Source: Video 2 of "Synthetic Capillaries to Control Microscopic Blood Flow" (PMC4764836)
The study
The authors use optical tweezers and light-polymerised hydrogels to place living human cells one by one, building small tubes meant to resemble capillaries inside a microfluidic device. They test the tubes' mechanics, blood flow and oxygen transport.

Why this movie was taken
It appears to belong to the blood flow tests; the caption gives only the video number, so this is inferred from the text. The tube is built from human microvascular endothelial cells around a lumen, flanked by pericytes, with fibroblasts outside, all in hydrogel. A 10% suspension of washed human erythrocytes in buffer is driven towards it by a pressure difference (up to 2.5 kPa in these tests). Single grey panel, apparently confocal transmitted light focused on the lumen along the tube axis; no fluorescent marker. Frames in these tests were 8–32 ms apart; the exact interval, pressure, lumen size and scale of this movie are not stated. Many frames in the file are repeats.

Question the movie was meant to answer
Do erythrocytes move in the tube, and if so along what path, how fast, and does the structure change meanwhile?

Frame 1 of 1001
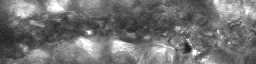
The system is a capillary assembled cell by cell: human microvascular endothelial cells enclose a lumen, pericytes flank them, fibroblasts lie outside, and hydrogel holds everything in place. In a living capillary, a pressure difference pushes erythrocytes through a bore often narrower than they are. They pass because they lack a nucleus, carry spare membrane over a spectrin skeleton and fold readily, while the wall stays intact and keeps the flow in its channel. Here pressure drives washed erythrocytes in buffer, so plasma proteins and clotting should play little part. The test is whether cells pass, along which path and how fast, and whether the soft wall gives way.

In this unlabelled view, contrast comes from refraction and absorption. A darker, granular band runs lengthwise between brighter, rounded bodies, probably wall or supporting cells and gel, so the band is the likely lumen region, although its edges are not sharp enough to separate endothelium from pericyte. Near one end, a small, sharply outlined, bent body stands out from the blurred texture beside a flanking cell. It could be an erythrocyte bent against the wall, but a membrane fold or debris would look similar. One frame cannot show flow or say which end is the inlet; displacement along the axis would settle what this body is.

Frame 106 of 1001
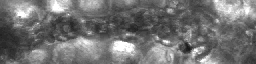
Erythrocytes are streaming through the lumen toward a dark, compact body near one end and on past it. From each distinct image to the next (every second file frame), outlines in mid-lumen advance by about a fifth of a cell width, those along the margin just before the dark body by less, and those beyond it by nearly half a width, while the rounded flanking bodies keep their places. The slow margin fits drag at a stationary wall. The fast stretch beyond the dark body probably marks a narrower path in depth or a plane nearer the axis.

The bent body from the start slides outward along the wall by about one cell width over the first thirty frames, far slower than cells nearer the middle, so it was a wall-hugging cell and not a fixed fold. A pale-centred ring is carried along the band late on, and a bright, elongated body now lies along the margin just before the dark one, perhaps an erythrocyte seen edge-on or stretched by shear.

The wall shows no lasting widening or collapse. The flanking bodies brighten and dim without shifting, probably because passing cells refract the transmitted light, so this need not mean deformation.

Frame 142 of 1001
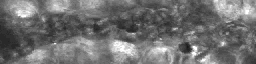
Erythrocytes keep streaming toward and past the dark body, and one near the wall lags behind the rest. The bright, elongated body along the margin advances steadily by about two cell widths over the interval, roughly half the pace of cells in mid-lumen, closes on the dark body, then fades from view. It is probably an erythrocyte slowed at the wall, where fluid velocity falls toward zero; its steady travel argues against a flexing membrane edge.

A compact dark patch midway along the band stays put, which refines the earlier picture: some of what lies in the band is fixed, perhaps wall material or an adherent cell, and flow must pass around or over it. Beyond the dark body, where the flanking cells draw apart, bright bodies cross in the longest steps, nearly half a cell width per image, and veer slightly toward the side on which the dark body sits. The flanking cells keep their spacing, so the wall appears to hold.

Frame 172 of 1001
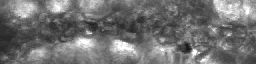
Erythrocytes keep streaming toward and past the dark body at an almost unchanged pace, and the granules and faint rounded outlines in the band, including several cell-sized rings near the dark body, all travel that way.

The bed they cross shows a second fixed site, a bright spot beside one flanking cell. It holds its place while its form changes from spot to bar to paired streaks, probably because cells passing over it bend the light differently. The dark patches next to it are not part of that site: each drifts downstream and is replaced by another, so they are probably erythrocytes or the gaps between them. The midway patch keeps its place and its own bright edge, which weakens by the end. Both fixed sites are probably refractile wall material or adherent cells.

The adjacent flanking cell brightens, dims and brightens again without its border shifting. Passing erythrocytes probably refract the light reaching it, so this is not evidence of swelling. The other flanking cells also hold position, with no lasting widening or collapse of the channel.

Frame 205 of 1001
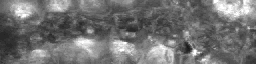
Erythrocytes near the wall move toward the dark body and meet it as an obstacle. A pale, cell-sized body hugs the margin beside the last flanking cell and advances by roughly half a cell width per view. A brighter one ahead of it moves the same way, then nearly stalls against the dark body before disappearing. Cells further into the lumen travel in the same direction in somewhat longer steps. This fits pressure-driven flow slowed at the wall, and suggests the dark body locally obstructs or diverts cells.

Beyond the dark body, another bent body with a bright edge slides along the opposite wall by about two cell widths while cells nearer the middle rush past, much as the first bent body did; both are probably erythrocytes pressed against the flanking cell there.

The midway patch and the bright spot beside the other flanking cell stay put, and dark patches keep drifting past the spot. The flanking cell near the dark body shows a clearer domed edge, probably uncovered as erythrocytes pass, though slight local flexing is possible. The flanking cells keep their spacing, so the wall appears to hold.

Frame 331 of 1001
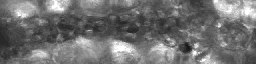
Erythrocytes keep streaming through the lumen toward and past the dark body, a little more slowly than at the start: mid-lumen outlines move about a sixth of a cell width per image, and those along the margin just before the dark body about an eighth.

The dark body remains a fixed site that passing cells meet. Bright material flares on both sides of it, is largely gone one view later, and by the end ring-like bodies lie against its lumen-facing side. Cells probably crowd or tilt there briefly and then move on, so it seems to obstruct locally without building a lasting plug. Its outline looks rounder when less overlapped, which need not mean a shape change. Beyond it, where the flanking cells draw apart, large rounded outlines recur in the same two places, probably fixed cells of the bed seen through the stream. Erythrocytes cross them in steps more than twice as long as those in the main lumen, so flow does not slow here in this plane.

The midway patch blurs and then reappears in place, fitting a fixed structure masked by passing cells. The flanking cells keep their positions, with no lasting deformation of the wall.

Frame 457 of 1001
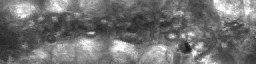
Erythrocytes keep streaming toward and past the dark body at a steady pace, with cells in mid-lumen moving about half as fast again as those along the margin just before it.

The wall margin is less uniform than it first seemed. A small, dark-rimmed, round body beside the flanking cells at the end away from the dark body stands out clearly in this interval, but it has sat in the same place since the opening frames, intermittently veiled by passing cells. It may be an erythrocyte adhering to the wall or a wall structure; an erythrocyte merely in slow fluid would have drifted on. The bright spot beside the neighbouring flanking cell keeps returning to one place, so it is probably a fixed refractile feature, as is the midway patch.

By the end, several bright, cell-sized bodies line the lumen side of the dark body, consistent with cells skirting an obstacle without plugging the channel. The adjacent flanking cell's domed outline sharpens and fades without a lasting shift, so the wall appears to hold.

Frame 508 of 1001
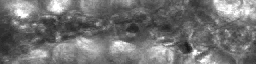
Erythrocytes keep streaming toward and past the dark body. By the end, much of the band away from it shows fine lengthwise streaks, consistent with cells aligned by shear or blurred by their motion, and in line with the axial flow.

The bright cells lining the dark body do not build up. They are gone within a view or two, others appear against it, and finally thin, bright streaks beside the last flanking cell creep toward its near side, probably cells edge-on in slow fluid at the wall. A pale strand reaching from the dark body into the lumen recurs in the later views at one place, so it is more likely a fixed membrane fold or protrusion than an edge of diverted flow. Beyond it, crowded rounded outlines do not mark pooling: cells cross that stretch in the longest steps of the whole field, over the rims of what are probably fixed underlying cells.

The small round body at the opposite end persists through most of the interval but is indistinct at the end, either masked or released, so firm adhesion is unproven. The midway patch stays fixed, and the flanking cells keep their spacing.

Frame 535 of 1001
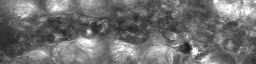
Erythrocytes are still streaming toward and past the dark body, somewhat more slowly than at the start, and one near the margin opposite the dark body can be followed throughout. A small ring the size of a cell creeps toward the dark-body end by about a tenth of its width per image, more than one cell width in all, a little slower than mid-channel cells. It keeps its outline for most of the way, so it is probably one erythrocyte in slow fluid near that wall.

The lengthwise streaks give way to rounded outlines, so any shear alignment was transient. Bright cells string toward the dark body, flare on its lumen side, then largely clear, again without a plug. Beside the flanking cell, the fixed bright spot brightens again as a new dark patch passes next to it, which looks like an old feature re-forming but is a fresh cell or gap each time. Curved outlines around the midway patch may mark cells diverted past it. The flanking cells keep their spacing, so the wall appears to hold.

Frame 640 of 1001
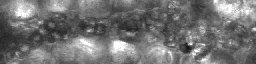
Erythrocytes are still streaming toward and past the dark body, and more are resolvable near the end away from it. The last two views show several rounded outlines with pale centres there, some out to the margin. A denser group may have arrived, or more cells may be face-on or in focus.

Small bright bodies appear beside the last flanking cell, then nearer the dark body, and later as thin streaks leading to it, as expected of cells creeping along that wall at about two-thirds of the mid-lumen pace. Bright material on the dark body's lumen-facing side keeps changing form without building a plug.

The small round body at the opposite end is distinct again at its old site, so it was probably masked rather than released. Near the margin opposite the dark body, bright outlines recur because one cell after another creeps through, the first of them by about two cell widths early in the interval, which agrees with slow fluid along both walls. The midway patch, the bright spot and the flanking cells hold position, so the wall shows no lasting deformation.

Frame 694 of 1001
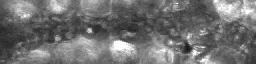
Erythrocytes near the wall are especially easy to follow at the end away from the dark body. A pale, rounded cell hugging the margin keeps its outline over the last twenty frames and advances by about one cell width, a tenth of a width per image, while a brighter body trails it. Mid-channel cells cover somewhat more ground over the same steps, as expected when drag slows fluid beside a stationary wall. Without the frame interval, absolute speed stays open.

Just before the dark body, a round, bright-centred cell creeps along the last flanking cell at a similar pace and stays recognisable as it closes on the dark body. The strand reaching into the lumen recurs at its usual place, then fades; no plug forms.

The bright edge beside the flanking cell becomes a sharp arc, then a compact spot, perhaps a passing cell at a fixed refractile site. Flanking cells brighten and sharpen without lasting displacement, so the wall appears to hold.

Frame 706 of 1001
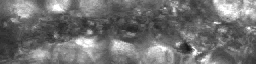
Erythrocytes are moving toward the dark body across the whole lumen. The compact bright body, the same round cell seen earlier beside the last flanking cell, creeps on by rather less than its own width and arrives at the near side of the dark body. Bright bodies at the opposite margin, and several dark patches in mid-channel that may be gaps between cells or cells out of focus, shift the same way.

Speed is nearly uniform across most of the lumen and falls by about a third only along the margin leading to the dark body. Such a blunted profile fits a crowded suspension moving almost as a plug with shear confined near a wall; blunted erythrocyte profiles are also measured in living arterioles (PMC5864934). Faster cells in other planes could go untracked, and absolute speed stays open.

Beside the flanking cell, the bright spot returns to its old place while its dark neighbour drifts on, so only the spot is fixed. One flanking cell dims as its neighbour brightens, without lasting displacement, so the wall appears to hold.

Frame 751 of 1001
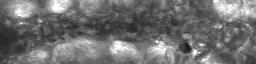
Two probable erythrocytes are now resolved well enough to follow, and both move toward the dark body. They appear as dark-rimmed, pale-centred rings, as biconcave discs look face-on. The leading ring advances by about two-thirds of its width, then by half or less per view, until a pale body, probably the same cell, sits at the dark body's lumen-facing edge. The ring behind takes short, fairly even steps, so the leader's slowing is probably local drag or deflection around the obstacle. Both stay nearly round: the lumen looks several cells wide, so they need not fold as in a narrow capillary.

The midway patch stays fixed while curved outlines form and dissolve around it, and lengthwise streaks return late in the lumen, probably sheared or motion-blurred cells. Beyond the dark body, a curved rim several cells long appears only in the last view, perhaps a membrane edge or aligned cells. The flanking cells hold position, with no lasting wall deformation.

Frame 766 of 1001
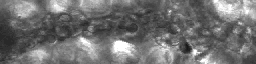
Erythrocytes keep streaming toward and past the dark body without slackening: mid-lumen outlines still advance by about a fifth of a cell width per image, among the fastest stretches since the start. What changes is how clearly some of them are seen. Rings with dark rims emerge at the end away from the dark body. One against the margin opposite the dark body barely advances over the last views, which fits slow fluid at that wall and not a halt of the stream. A lengthwise edge becomes crisp along the same margin and persists for several views, as do fine contours just before the dark body. More cells lying face-on, or a small focus shift, could sharpen these; the band does not brighten as it probably would if absorbing cells had thinned out.

The bright spot beside the flanking cell stays put while resolving into a small ring. It may therefore be a lodged cell rather than just a refractile piece of wall. The midway patch also gains a rounded rim, favouring an adherent cell there.

Beyond the dark body, pale bodies keep crossing; the curved rim fades and was transient. The neighbouring flanking cell's lumen-facing shoulder brightens, then narrows, without lasting displacement.

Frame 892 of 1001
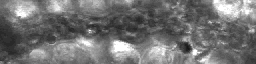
Erythrocytes keep streaming toward and past the dark body, at first briskly and then a little more slowly toward the end of the interval. The crisp rings at the end away from the dark body are lost and the band fills with fine, crowded granules, probably cells at other tilts or depths. Short lengthwise streaks appear there midway and then break up, consistent with brief shear alignment or motion blur.

The bed shows three persistent sites. The bright spot beside the flanking cell and the midway patch, with the bright bar at its edge, stay put throughout, while a large curved rim beside the patch lasts about one view and probably marks passing cells. The small round body at the far end also keeps its site, favouring adhesion or a fixed wall feature.

At the dark body, the strand reaching into the lumen returns at its old place and is then masked again, and the bright cells nearby turn over without forming a plug. Flanking cells flicker in brightness but keep their spacing, so the wall appears to hold.

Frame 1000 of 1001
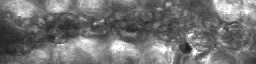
Erythrocytes are still streaming toward and past the dark body as the movie ends, about a quarter slower in mid-lumen than at the start. Near the end, a bright, folded, V-shaped body, probably a bent erythrocyte, creeps along the last flanking cell by more than one cell width. It swings from lying nearly along the wall to standing across it before it blurs near the dark body, as expected of a cell turned by shear beside a wall.

Large, rounded outlines several cells wide appear early and again at the end away from the dark body, perhaps loose groups of erythrocytes. Beyond the dark body, a rounded granular outline recurs in the same area; it is probably a fixed cell of the bed, since erythrocytes cross it in the longest steps in the field.

The midway patch keeps its bright bar throughout, and the bright spot beside the flanking cell holds its place as dark patches drift past it. Bright cells reach the dark body's lumen side and clear again without forming a plug. The domed flanking cell loses its sharp outline at the end but not its position, and the wall shows no lasting deformation.

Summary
Endothelial cells, flanking cells and hydrogel form a channel through which pressure drives suspended erythrocytes. Times are frame numbers, since the interval is unknown. Erythrocytes stream throughout, always toward the dark body near one end and on past it, with no stop or reversal between frames 1 and 1001. Single cells can be followed in every part of the movie: an elongated body at frames 105–141, a ring at 513–535, a compact cell at 681–717, two rings around 710–755 and a folded, turning cell at 965–997. Cells along the margins lag behind those in mid-lumen, and cells beyond the dark body move fastest. Mid-lumen pace drifts by about a quarter, highest in the first 200 frames and again near 700–800, lowest near 500–550 and at the end. Bright cells repeatedly reach the dark body and clear without plugging the channel. The midway patch, the bright spot beside one flanking cell and a small round body at the far end hold their places. The flanking cells brighten and dim, probably because passing cells refract light, but keep their positions. Many tracked cells stay nearly round, fitting a lumen several cells wide, so single-file capillary folding is not shown.

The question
The movie answers most of it. Erythrocytes move, and their path runs lengthwise through the lumen toward and past the dark body, across mid-channel and along both margins. Relative speed is clear: about a sixth of a cell width per distinct image (every second file frame) in mid-lumen, about a tenth along the margin before the dark body, and nearly half a width beyond it. Before the dark body the profile is blunted, nearly uniform across the core. Absolute speed needs assumptions. If each distinct image is one recorded frame 8–32 ms apart and a cell is about 8 µm wide (PMC8541681), mid-lumen cells move at roughly 40–170 µm/s and those beyond the dark body at roughly 100–450 µm/s. Averaged over successive tenths of the movie, the flanking cells shift by no more than about 2% of a cell width, so there is no lasting widening or collapse. Brief elastic deformation cannot be excluded.

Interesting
First, the dark body meets many erythrocytes yet never gathers a lasting plug. Cells at the wall slow against it, while those beyond it speed up and veer toward its side. It may be a protruding wall cell or debris, with a pale strand reaching into the lumen from the same place throughout. I am confident that it stays fixed, but not of its identity. The faster flow beyond it, where the flanking cells draw apart, suggests that the channel is shallower there or that the focal plane lies nearer its axis. Imaging in depth with membrane and nuclear stains would test this.

Second, the midway patch, the bright spot and the small round body are fixed from the first hundred frames to the last and may be adherent erythrocytes or wall protrusions. Confidence that they are fixed is high; their nature is unknown. Flushing with cell-free buffer, then labelling erythrocytes and endothelium separately, would distinguish these.

Third, bent bodies slide slowly along the wall beyond the dark body around frames 1–31 and 165–205, and similar bright-edged bodies appear near there around 993–1001. They are probably different erythrocytes dragging against the flanking cell, not a fixed fold. Whether they touch the wall or ride in slow fluid beside it is open; tracking at higher magnification as pressure is lowered would show whether they stick.

